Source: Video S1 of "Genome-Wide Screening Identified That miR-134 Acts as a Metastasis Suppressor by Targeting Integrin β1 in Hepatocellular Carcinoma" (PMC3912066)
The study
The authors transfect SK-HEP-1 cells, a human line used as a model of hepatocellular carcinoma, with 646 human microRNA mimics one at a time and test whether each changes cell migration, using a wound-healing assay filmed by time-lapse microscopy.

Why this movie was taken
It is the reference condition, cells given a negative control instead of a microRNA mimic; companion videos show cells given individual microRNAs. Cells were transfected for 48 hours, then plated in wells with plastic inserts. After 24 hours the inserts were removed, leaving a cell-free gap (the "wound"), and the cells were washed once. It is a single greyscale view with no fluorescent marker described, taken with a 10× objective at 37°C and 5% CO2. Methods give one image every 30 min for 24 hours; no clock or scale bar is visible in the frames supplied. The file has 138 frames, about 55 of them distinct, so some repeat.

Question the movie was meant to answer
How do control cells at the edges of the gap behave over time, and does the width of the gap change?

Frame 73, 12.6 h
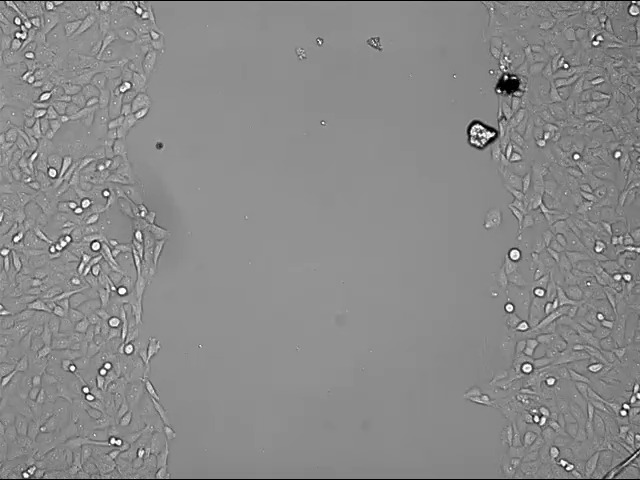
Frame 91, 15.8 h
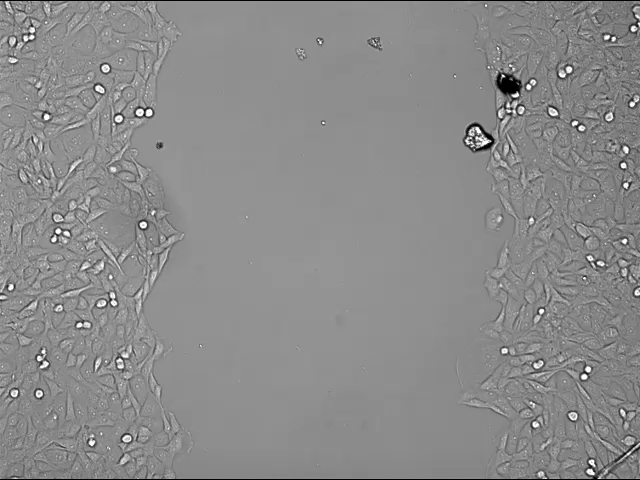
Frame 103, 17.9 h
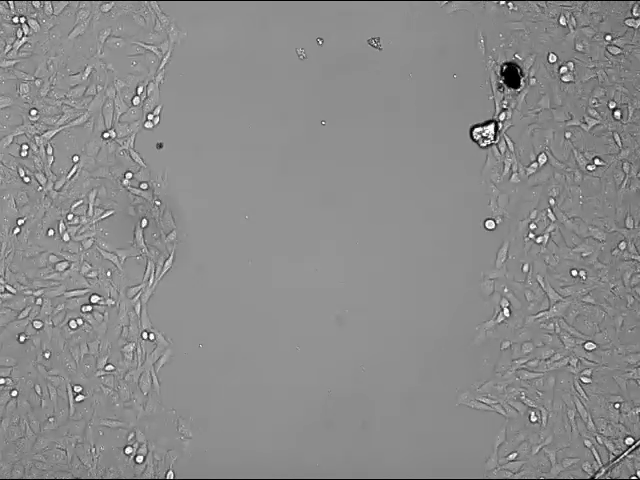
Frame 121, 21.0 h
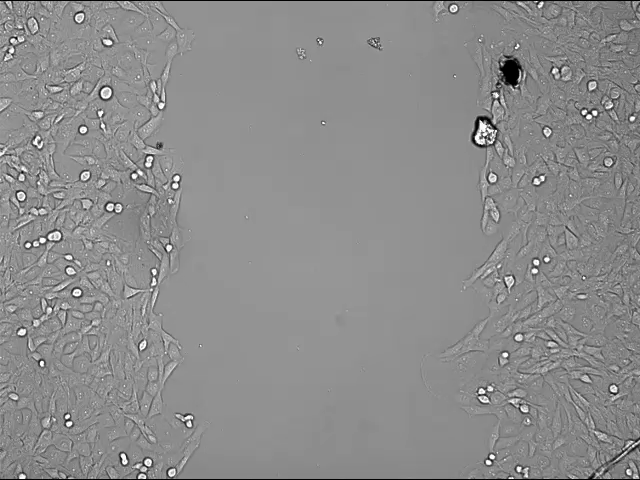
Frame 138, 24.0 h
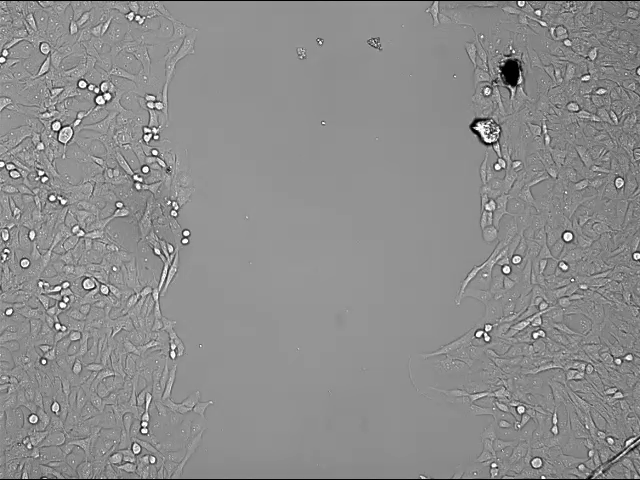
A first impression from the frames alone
A flat fan-shaped cell with no visible division overtakes the pointed leader. Seen: a very flat cell with a smooth curved edge appears above the pointed tip at about 10.5 h, draws level by about 16 h and leads to the end. Cells at the pointed tip round and divide repeatedly while that tip stalls. No rounding of the fan cell is seen in about 13 h. Inference: the best leader may be a cell in a distinct state (long interphase, cell-cycle arrested, polyploid, or unusually high Rac/Arp2/3 activity), so leadership may go to cells that do not stop to divide. Division may not be the cause, because the old tip also stays still for hours after its daughters respread.

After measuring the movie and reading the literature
A giant flat cell takes over the lead
In one control film of liver-tumour cells filling a gap, one very large, thin cell slides past an older pointed group and leads for the last eight hours without visibly dividing, but most of the older group's long stall comes when none of its tip cells is dividing, so a pause for division does not account for that stall.

The event is real, but it is one cell in one control movie. At the lower right edge a very thin cell with a smooth curved front becomes clear at frame 61 (10.5 h), beside a pointed multicellular outgrowth. Its front moves from x=497 to 409 px in 12.6 h at a steady 6.8 px/h, passes the tip at about frame 91 (15.8 h), and leads to the end. Compression hides the arc at times, notably frames 103-105, but granules in the cell centre move smoothly through every distinct frame inspected and nothing there rounds up. A single undivided cell is therefore very likely. Its outlined area, 1,100-2,200 px2, is about 6-12 times the median of 116 segments in the neighbouring sheet (180 px2), with an uncertain rear border.

What this means is untested: nuclei, cell cycle, actin and ploidy are unlabelled, and one fan cannot show who becomes a leader. The proposed link to division is not supported. Three tip divisions were seen, at frames 55, 61-63 and 117-123. The first two overlap a hold of about 2.5 h, which favours the proposal. The much longer stall, frames 75-123, has no tip division for its first seven hours, and the tip advances after the last one. So division does not account for most of the stall, though it may have contributed earlier. Thirteen hours without division is also unremarkable for a cultured cell.

I tested the wider idea by aligning front movement to rounding events. In the control, advance in the next 2 h was 3.8 px against 5.35 px at random positions (44 events), inside the random range of 3.45-7.59; miR-134 showed the opposite direction, also inside its range. A band test was null. Segmentation is imperfect, so a small cost of division remains possible. Two cases picked by eye show the front holding through division: one on the left edge, and one in miR-891a where an undivided companion was foremost.

My inference is that a large, well-spread cell found free space and kept a broad protrusion going. No similar takeover was seen in the sampled parts of the two other movies.

The source paper reports population migration, not leaders; Figures 1 and 5 were opened. Large leaders with broad lamellipodia are known (PMC4776176; PMC6110746), and cell-cycle delay as a cause of leadership is published for epithelium (PMC9091983). What remains is one filmed example of a known kind.

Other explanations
(1) Non-dividing state (long interphase, arrest, p21-high) causes leadership: about 12%. For: no rounding in 13 h; published in other epithelia; small non-significant drop in front advance after rounding. Against: n=1; tip stall mostly free of division; 13 h is shorter than a typical cultured-cell cycle (general knowledge), so not dividing is unremarkable. (2) Polyploid or binucleate giant cell, as a description compatible with the best explanation: about 35%. For: outline about 6-12 times the median segment, large nucleus-like body at f61. Against: DNA not labelled; thin spreading alone enlarges area. Figure 5 shows multinucleate cells in control Huh-7, but its two control SK-HEP-1 cells have one nucleus each. (3) Succession of cells or shared lamella: about 10%. Against: one granule cluster moves smoothly. For: arc lost or fragmentary at f97-109, spindle cells overlap the upper edge from f115, rear border unclear. (4) Pulling by followers elects the new leader: about 18% (may contribute). Streaming cells lie behind; forces unmeasured. (5) Encoding or drift artefact: under 3%; fixed debris stays put while the arc moves steadily.

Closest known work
Nearest opened: PMC4776176 (passages): endothelial leaders are larger than monolayer cells, with active lamellipodia and about twice the free perimeter of other edge cells. Same phenotype; differs in not following (in the passages read) one leader overtaking another or its divisions. PMC9091983 (passages; commentary): leaders are flattened with raised Rac1; p21-dependent CDK inhibition and cell-cycle delay instruct leaders; it also cites cytokinesis-impaired leading cells in epicardium. So the first reader's hypothesis is already published for epithelium. PMC5437311 (passages): purified lung-cancer leaders grow more slowly and about 70% have mitotic defects, but cell-cycle profiles do not differ without starvation. PMC6110746 (passages): MDCK leaders with large lamellipodia; additional leaders arise from existing outgrowths. PMC12374962 (opening only): migration and invasion of polyploid giant cancer cells with daughter cells. Left as new: only one filmed example in SK-HEP-1 of a giant flat cell replacing a dividing multicellular tip.

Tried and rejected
Band-by-band front advance against rounding: loses the thin fan, fragments tracks, fooled by debris at right y 30-150, fails on miR-891a (negative advances); weak support only. Event-aligned front test, excluding debris and fan zones: inconclusive, small non-significant drop after rounding in the control; miR-891a not run because segmentation failed. Tracing the fan before f57: inconclusive. An earlier size comparison with one hand-drawn neighbour was replaced by 116 watershed segments. A micrometre speed was dropped for lack of a scale bar. Searches for FUCCI or leader switching at division gave no direct test of leader loss at mitosis in a sheet.

